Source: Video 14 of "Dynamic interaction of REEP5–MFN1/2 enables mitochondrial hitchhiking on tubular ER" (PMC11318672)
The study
The authors work in cultured mammalian cells and ask whether REEP5, a protein that shapes tubules of the endoplasmic reticulum (ER), and the mitochondrial proteins MFN1 and MFN2 act together at ER–mitochondria contacts, and what this does to mitochondria.

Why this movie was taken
It is a forced-binding test. A live U2OS (human) cell expresses FRB-mEmerald-REEP5, FKBP-HaloTag-MFN2 (red, on mitochondria) and mCherry-KDEL (ER marker, shown in green). Rapamycin locks the FRB and FKBP tags together, so REEP5 and MFN2 are held together irreversibly. 20 nM rapamycin is added during filming; a "+ Rapamycin" label is present in the last frame. Three panels show the same field: red and green overlaid (left), red alone (middle), green alone (right). The REEP5 signal does not appear to have its own panel. Laser-scanning confocal microscope, one frame every 19.2 s. The caption says over 12 min; the printed clock runs from 0 to 556.8 s in the usable frames. Scale bars 2 µm.

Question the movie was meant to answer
Does locking REEP5 to MFN2 change how the mitochondrial MFN2 signal is arranged relative to the ER, and if so, how and when?

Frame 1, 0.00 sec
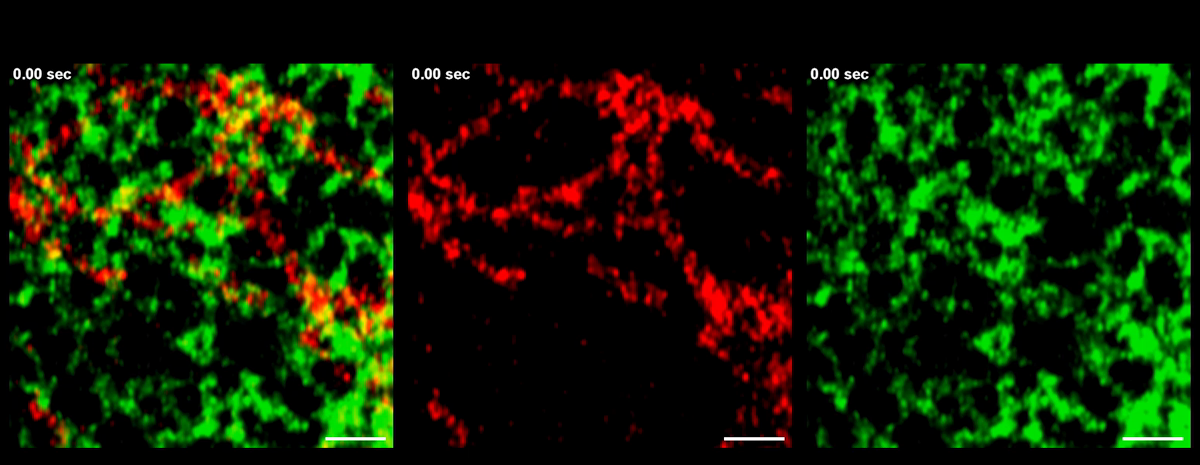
Mitochondria and the ER lie side by side in this U2OS cell, and the experiment is about to turn what are normally regulated, reversible contacts between them into permanent ones. MFN2 sits in the outer mitochondrial membrane, where it is known to drive fusion and has been linked to ER tethering; REEP5 is a hairpin protein that wedges into ER membrane and favours curved tubules. Rapamycin will bridge FKBP on MFN2 to FRB on REEP5, so any place where the two membranes come close enough can lock, and MFN2 or whole mitochondria may then be held or pulled along the ER.

The frame carries no rapamycin label, so I read it as the unlocked baseline. FKBP-Halo-MFN2 marks long, thin, branching mitochondria, with beaded signal along their length, that converge in two or three dense clusters and leave wide areas empty. The KDEL-marked ER lumen spreads through almost the whole field as an irregular mesh with thicker patches, including where there are no mitochondria. The two signals overlap mainly in the clusters, while many mitochondrial stretches run beside ER or across gaps in it. Overlap at confocal resolution shows proximity, not tethering, and REEP5 itself is not displayed, so its binding must be inferred from how MFN2 responds.

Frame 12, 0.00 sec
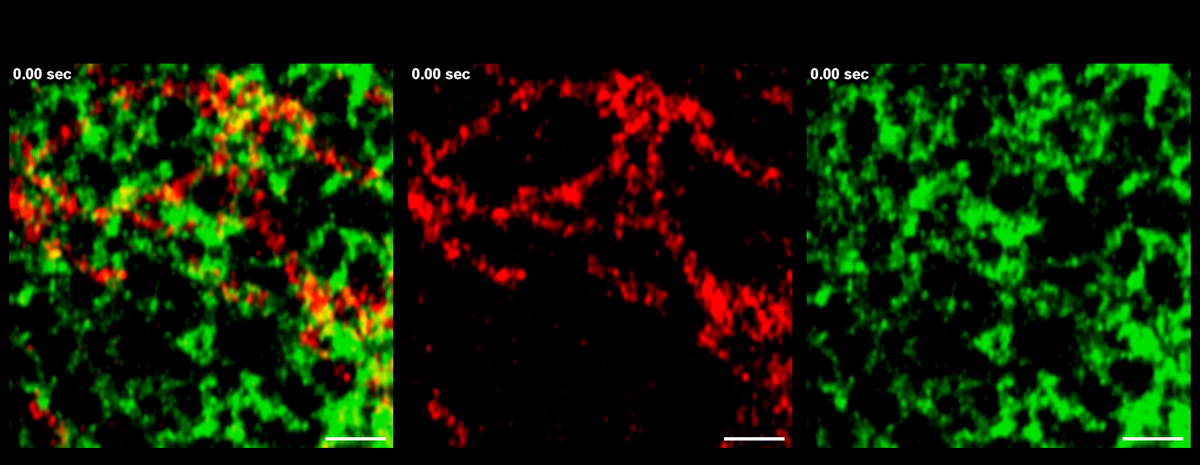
The cell is still at its unlocked baseline, and no biological time has passed: the clock stays at 0.00 sec, and the MFN2-marked mitochondria and KDEL-marked ER match the previous view down to single beads and mesh gaps. In live U2OS cells ER tubules normally rearrange within seconds and mitochondria wiggle and slide, so a match this exact means one time point is being held, not that the organelles are stationary or already tethered.

This interval therefore says nothing about how mobile mitochondria are before rapamycin, or how long their ER contacts last. It leaves one reference state: MFN2 spread in beads along extended, branching mitochondria, with large ER-filled areas nearly free of it. If locking to REEP5 matters, MFN2 or the mitochondria carrying it should depart from that layout relative to the ER.

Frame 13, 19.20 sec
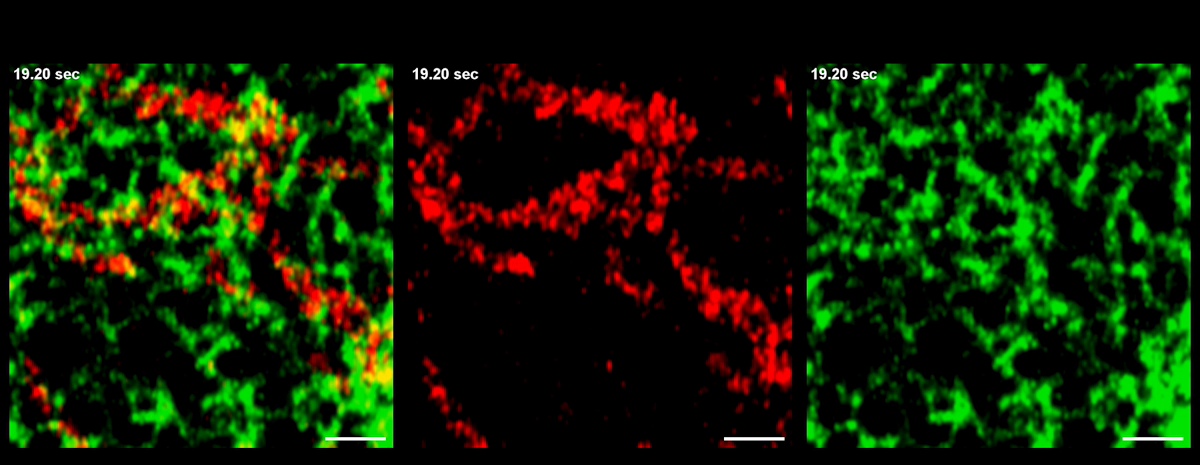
With no rapamycin label yet, both organelles are showing their ordinary mobility, and the ER is remodelling faster than the mitochondria. Within 19 s the KDEL-marked lumen has redrawn much of its mesh: the thick central patch has become a looser set of strands, and many gaps have closed or opened elsewhere, while the densest ER region remains. Tubule growth, sliding and junction movement along microtubules probably cause this, though 19 s is too long to follow single tubules, and slight focus drift could add to it.

The mitochondria shift but keep their plan. MFN2 still outlines the same large loop and the diagonal branch leading from it, with the branch narrower and a side arm repositioned by about a micrometre. MFN2 remains spread in beads along these lengths, without new foci or spreading into mitochondria-free ER. Overlap changes as the ER moves past, as expected of unlocked contacts, and gives a moving baseline for judging later change.

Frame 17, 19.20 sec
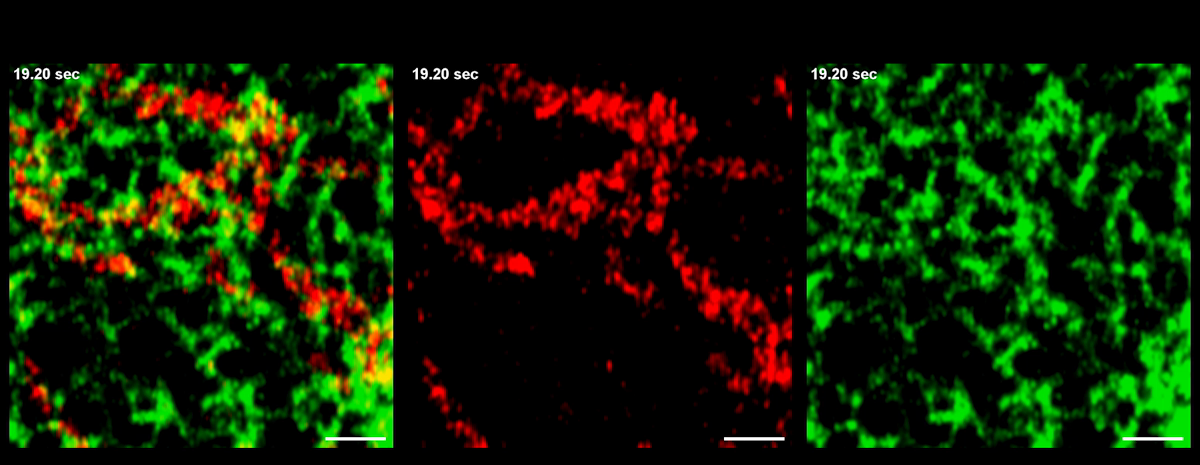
[clock 19.20 sec] The cell has not advanced in time: the clock still reads 19.20 sec, and the MFN2-marked mitochondria and the KDEL-marked ER repeat the previous view bead for bead, so this is the same time point held on screen. It says nothing about whether organelle movement has slowed or contacts have stabilised.

The held view does fix the second pre-label reference. MFN2 remains confined to the mitochondrial loop and its branches, in beads of uneven brightness, and most of the ER mesh outside them carries almost no MFN2 signal. Overlap with the ER is patchy along the same mitochondrion, strong at the junction of the loop and weak along other stretches, which is what chance proximity plus ordinary reversible contacts would both give. A REEP5–MFN2 lock would probably need to produce a lasting change in this pattern, beyond the shifting overlap already seen between the first two time points.

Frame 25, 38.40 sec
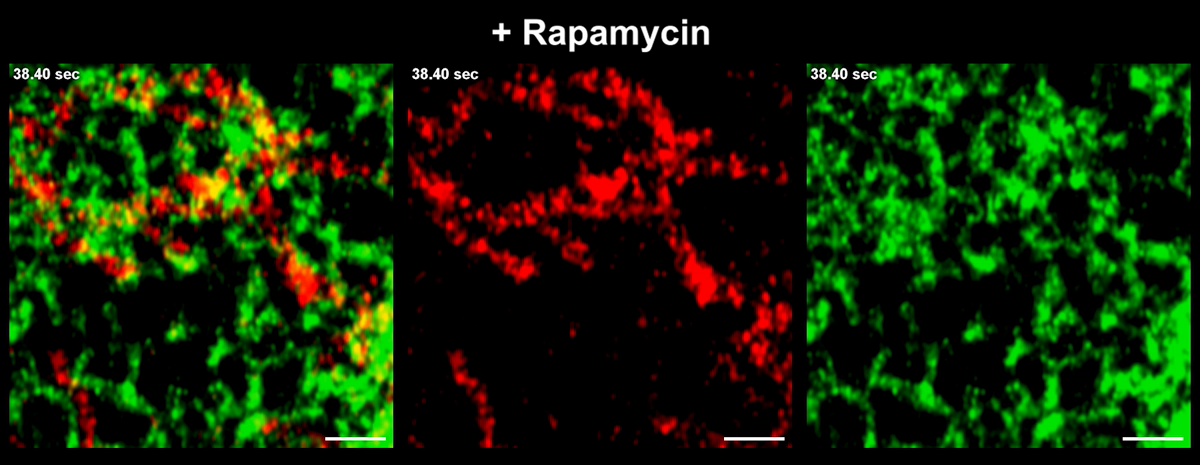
Rapamycin is now marked as present, so FRB-REEP5 and FKBP-MFN2 can begin to lock, but the cell is at most about 19 s into exposure. Rapamycin crosses membranes readily, and in other cells FKBP–FRB pairing typically builds over tens of seconds to minutes, more slowly at low doses such as 20 nM, so only a few bridges have probably formed.

MFN2 is densest in two patches of about 1 µm² each, one on the lower limb of the mitochondrial loop and one on the diagonal branch. Both places already carried dense stretches of similar area before rapamycin, so the patches have tightened rather than arisen. The limb patch lies mostly on KDEL-marked ER; the branch patch has no more ER signal than the field average. That mismatch argues against reading both as new tethers. Mitochondria bunching, crossing or tilting into focus could produce them too.

Elsewhere MFN2 stays beaded along the same loop and branches, and the ER keeps redrawing its mesh as before. Whether the patches persist, and gain ER, will be the test.

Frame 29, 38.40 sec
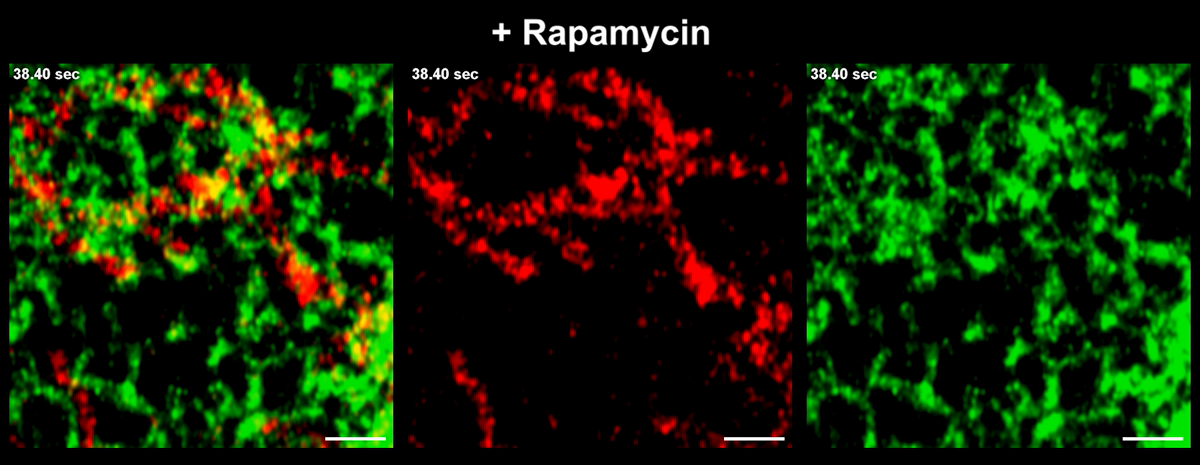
The cell has not moved on in time: the clock still reads 38.40 sec, and the MFN2-marked mitochondria and the KDEL-marked ER repeat the previous view bead for bead, so this is the first rapamycin-labelled time point held on screen. The two compact MFN2 patches, one on the lower limb of the mitochondrial loop and one on the diagonal branch, therefore cannot yet be called persistent. Their unchanged shape is no sign that REEP5–MFN2 bridges have fixed them in place.

The held view does give the earliest post-rapamycin state. MFN2 still follows the mitochondrial loop and branches, and the ER mesh away from mitochondria remains nearly free of it, so MFN2 has not visibly redistributed along the ER. That fits either very few bridges so far, or bridges forming only where the membranes already lie close, which would not by themselves alter the layout at this resolution.

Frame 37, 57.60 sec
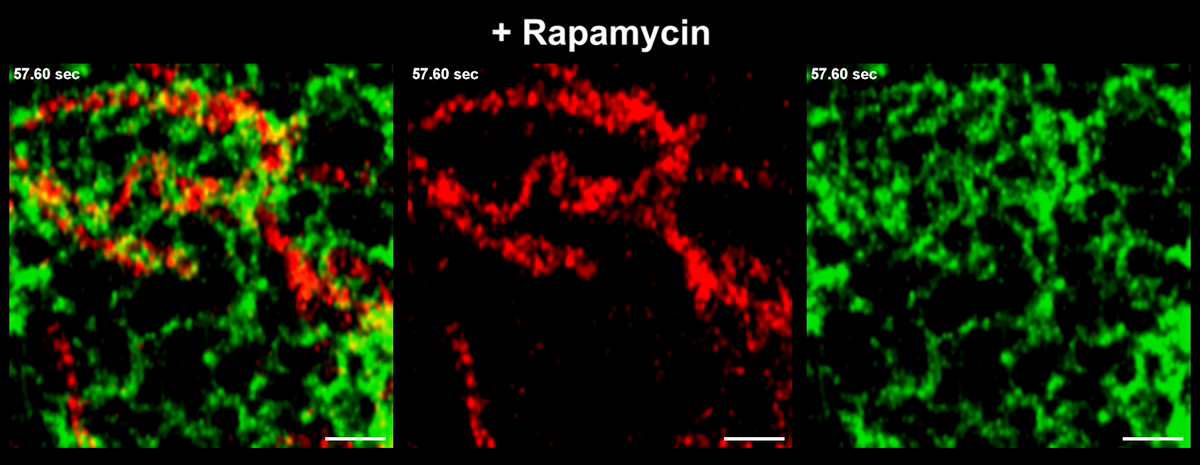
Within at most about 38 s of rapamycin, the mitochondria are still bending and sliding, so any REEP5–MFN2 bridges formed so far have not immobilised them. The lower limb of the loop, nearly straight before, now buckles into an arch about 1.5 µm high, and the separated MFN2 stretches below it read as one continuous arm. Motor pulling or a moving ER tubule could bend a mitochondrion this way; a locked contact dragging it is possible, but one interval cannot separate these.

Both MFN2 patches persist with opposite surroundings. The limb patch is a little smaller, about 0.9 µm², and still overlaps ER beside the arch; the branch patch has lengthened to about 1.4 µm² yet carries less ER signal than before. Density of MFN2 and contact with ER are therefore not rising together, which favours bunching or focus over tethering as the cause of both.

The KDEL-marked ER has redrawn its mesh around the loop, with a thick strand now at the loop's junction, much as it did before rapamycin. MFN2 remains on mitochondrial outlines and has not spread into mitochondria-free ER, so no lock-specific redistribution is visible yet.

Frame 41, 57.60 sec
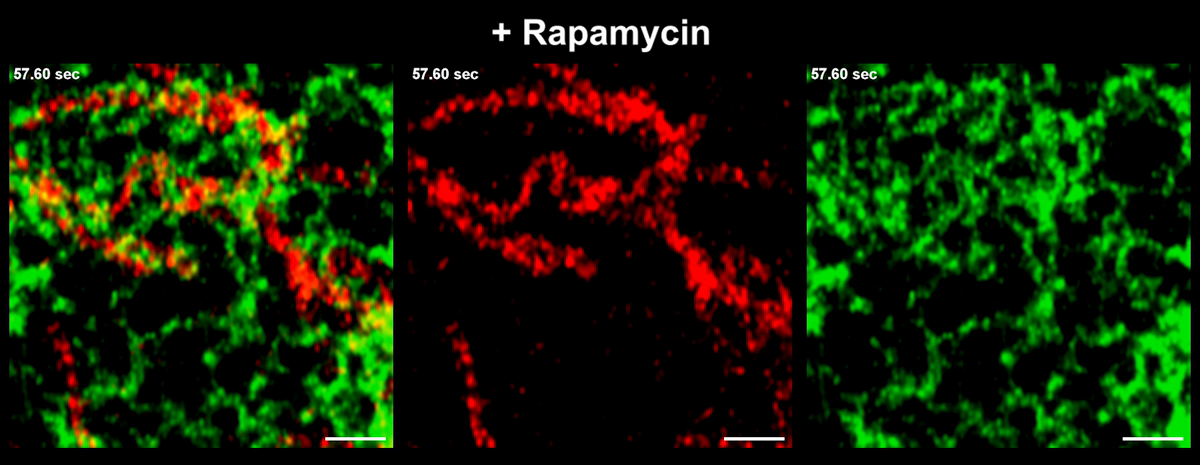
The cell has not advanced in time: the clock still reads 57.60 sec, and MFN2-marked mitochondria and KDEL-marked ER repeat bead for bead. The unchanged arch in the loop's lower limb is therefore no evidence that REEP5–MFN2 bridges are holding it in that shape.

The held view does show that the dense MFN2 cluster on the lower limb sits at the foot of the arch and overlaps ER, so an anchor there is possible but not shown.

The mitochondria also offer a useful comparison for later. The arm below the arch overlaps ER in patches, whereas the isolated mitochondrion lower in the field runs mostly through an ER-poor gap before reaching denser ER. If bridges need membranes already close together, MFN2 should probably rearrange first where ER is abundant. So far it remains on mitochondrial outlines in both.

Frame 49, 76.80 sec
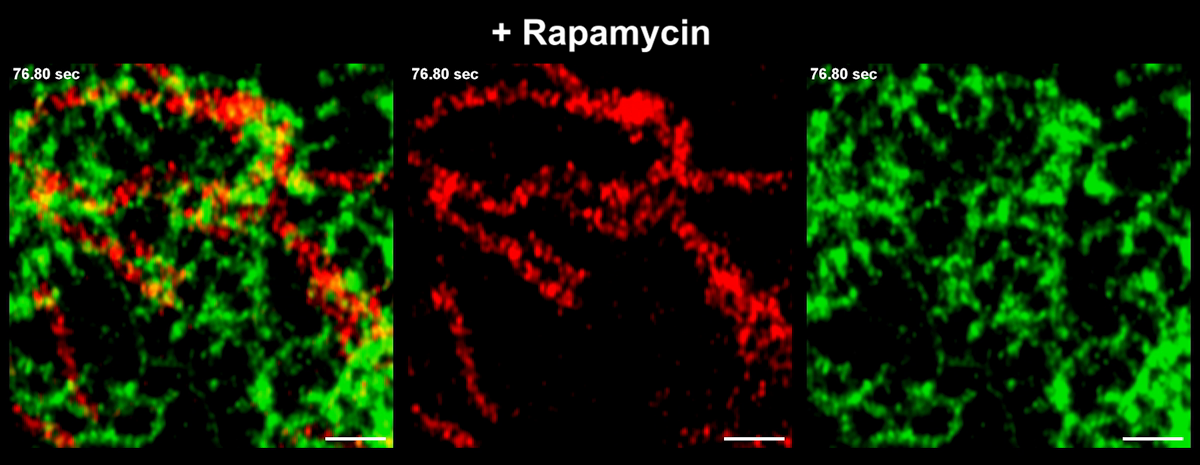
The mitochondria remain flexible at most about 58 s into rapamycin, so bridges are either still few or are moving along with both organelles. The arch in the loop's lower limb has largely flattened within 19 s, which argues against a rigid tether holding that bend and suits a transient motor pull or push from neighbouring ER.

The two MFN2 patches I was following now part ways. The lower-limb cluster has dispersed into beads interleaved with ER, although it was the one overlapping ER. The branch keeps a dense stretch of similar size, about 1.3 µm², but it now lies further along the branch and partly over ER. The loop's upper limb stays densely marked, as it was before the arch flattened, and is slightly more compact. Loss of the ER-associated cluster while others shift along their mitochondria looks like ordinary bunching or focus change rather than progressive locking.

The free end of the arm below the loop is the better candidate for contact, because ER strands now intermingle with its MFN2 beads. The isolated mitochondrion's upper end also touches an ER patch. Such overlap could be chance as the ER redraws its mesh; whether it lasts matters. MFN2 still follows mitochondrial outlines, without spreading through mitochondria-free ER.

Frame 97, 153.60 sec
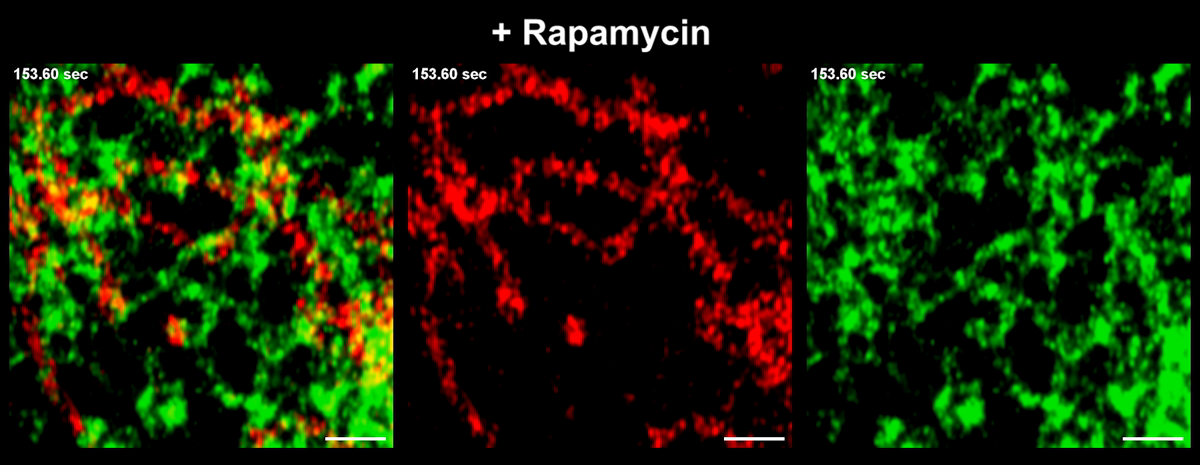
Up to about 134 s into rapamycin, the mitochondria are reorganising their network rather than freezing, so bridging is either still sparse or leaves them able to move. The arm below the loop first curls around a patch of ER. By 115 s an MFN2 strand spans from the left junction toward the right one, and it persists, closing a second, smaller loop. Fusion, which MFN2 promotes, could explain this, but a mitochondrion sliding alongside another would look the same.

The arm end I called the better contact candidate does not hold its position, which weakens that reading. A shorter arm now hangs from the left junction, and a compact MFN2 body lies apart below it, partly over ER; it could be a fragment or a tip rising into focus.

MFN2 overlaps ER repeatedly at the left junction and beside the dense ER region, where overlap is also likeliest by chance. The lower arc still has ER-poor stretches, and MFN2 has not spread along the wider ER mesh, so a lock-specific rearrangement is not yet clear.

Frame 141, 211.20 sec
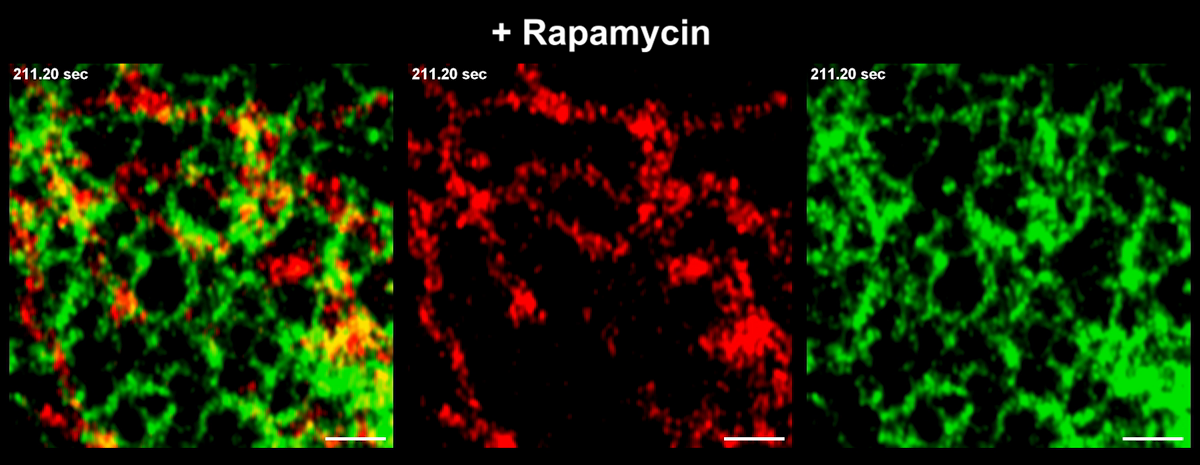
Up to about 192 s into rapamycin, the mitochondria still rearrange, but one ER association now lasts longer than the earlier ones. The lower arc of the small loop sags downward by 192 s and recoils by 211 s, and KDEL-marked ER overlaps part of it at each time point, ending as a thick strand along it. Shared movement is what REEP5–MFN2 bridges could produce, although ER tubules in unmanipulated cells also travel with mitochondria.

The small loop opens again at its left side, so its earlier closure looks more like sliding or brief contact than stable fusion. The isolated MFN2 body shrinks and is gone by 211 s, probably by leaving focus or joining a nearby mitochondrion.

By 211 s, MFN2 is less even: dense patches at the right junction and beside the dense ER alternate with thin beaded stretches. Those patches overlap ER, but another new one lies in an ER-poor gap. The ER mesh also looks finer, so a focus shift may contribute; clustering specific to locking remains unproven.

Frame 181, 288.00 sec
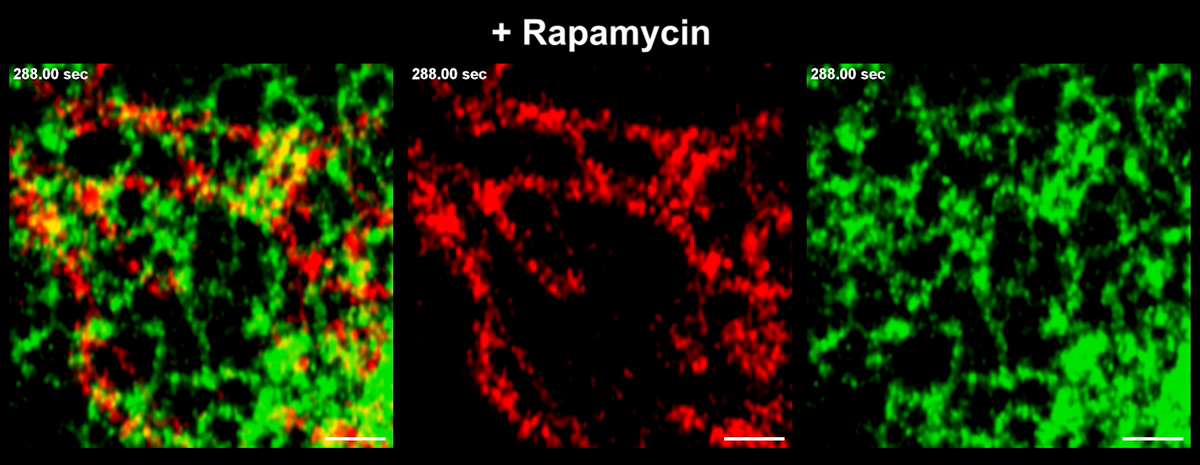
Up to about 250 s into rapamycin, the mitochondria keep remodelling as tubules, and one now starts to move bodily toward the dense ER. The long mitochondrion below the left junction thickens, and its lower part shifts about 1.4 µm toward the dense ER between 250 and 288 s, joined by a finer parallel strand. The dense ER itself has grown from about 8 to 15 µm² since 211 s. Bridges could couple the two, but crowding toward the cell interior or a focus change could do the same. MFN2 covers about 31% of the field against 23% at baseline, still along mitochondria rather than out along the ER mesh.

The small loop closes at 230 s, sags into a deep curve, then opens on its right side by 269 s, leaving a hooked arm that is shorter and fainter by 288 s. The thick ER strand along the arc breaks up, although the arm's tip still touches ER. The dense MFN2 patch beside the dense ER loosens into a mesh, which argues against progressive clustering there.

The right junction is the stronger candidate for contact, with MFN2 and thick ER overlapping throughout as both change shape, but overlap there preceded this interval.

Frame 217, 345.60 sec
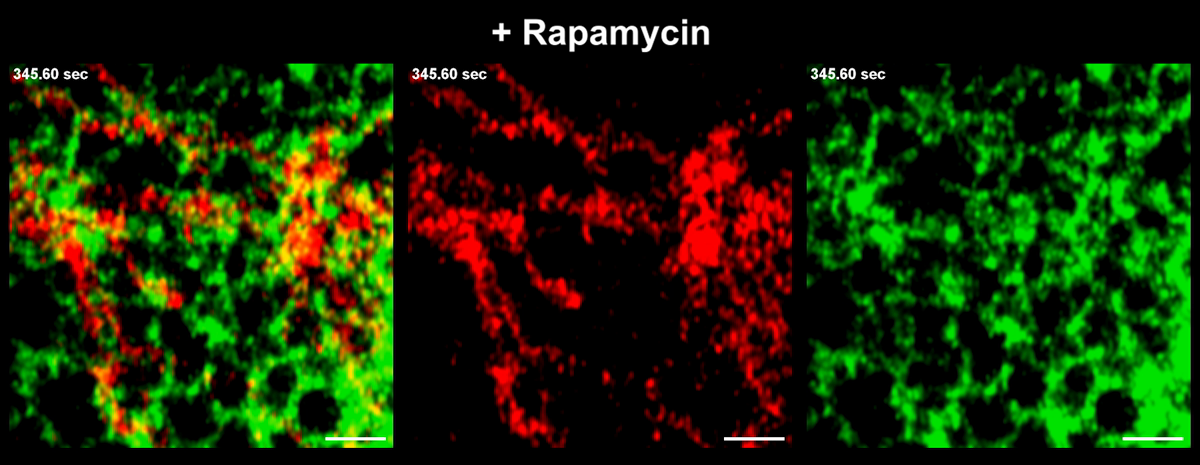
Up to about 326 s into rapamycin, MFN2-bearing mitochondria are gathering at the right junction, the clearest candidate so far for a lock-related change. MFN2 forms a dense column about 5 µm long by 307 s that thickens by 326 s, and by 345 s its lower end is a solid mass about 2 µm long. That lower end is mostly ER-poor at 326 s and mostly on KDEL-marked ER by 345 s, so compaction precedes some of the overlap there. REEP5–MFN2 bridges could gather mitochondria along ER, but contact that follows compaction is a weak case for bridges causing it; sliding, crossing or tilting mitochondria would also concentrate signal.

The hooked arm changes its connection to the left side, yet its tip overlaps ER at each of these time points, the most durable small contact so far.

Beside the dense ER, MFN2 ends as scattered fine beads over a wider area. This may be early redistribution, or mitochondria moving through focus; elsewhere mitochondrial outlines persist and the ER remains a mobile mesh.

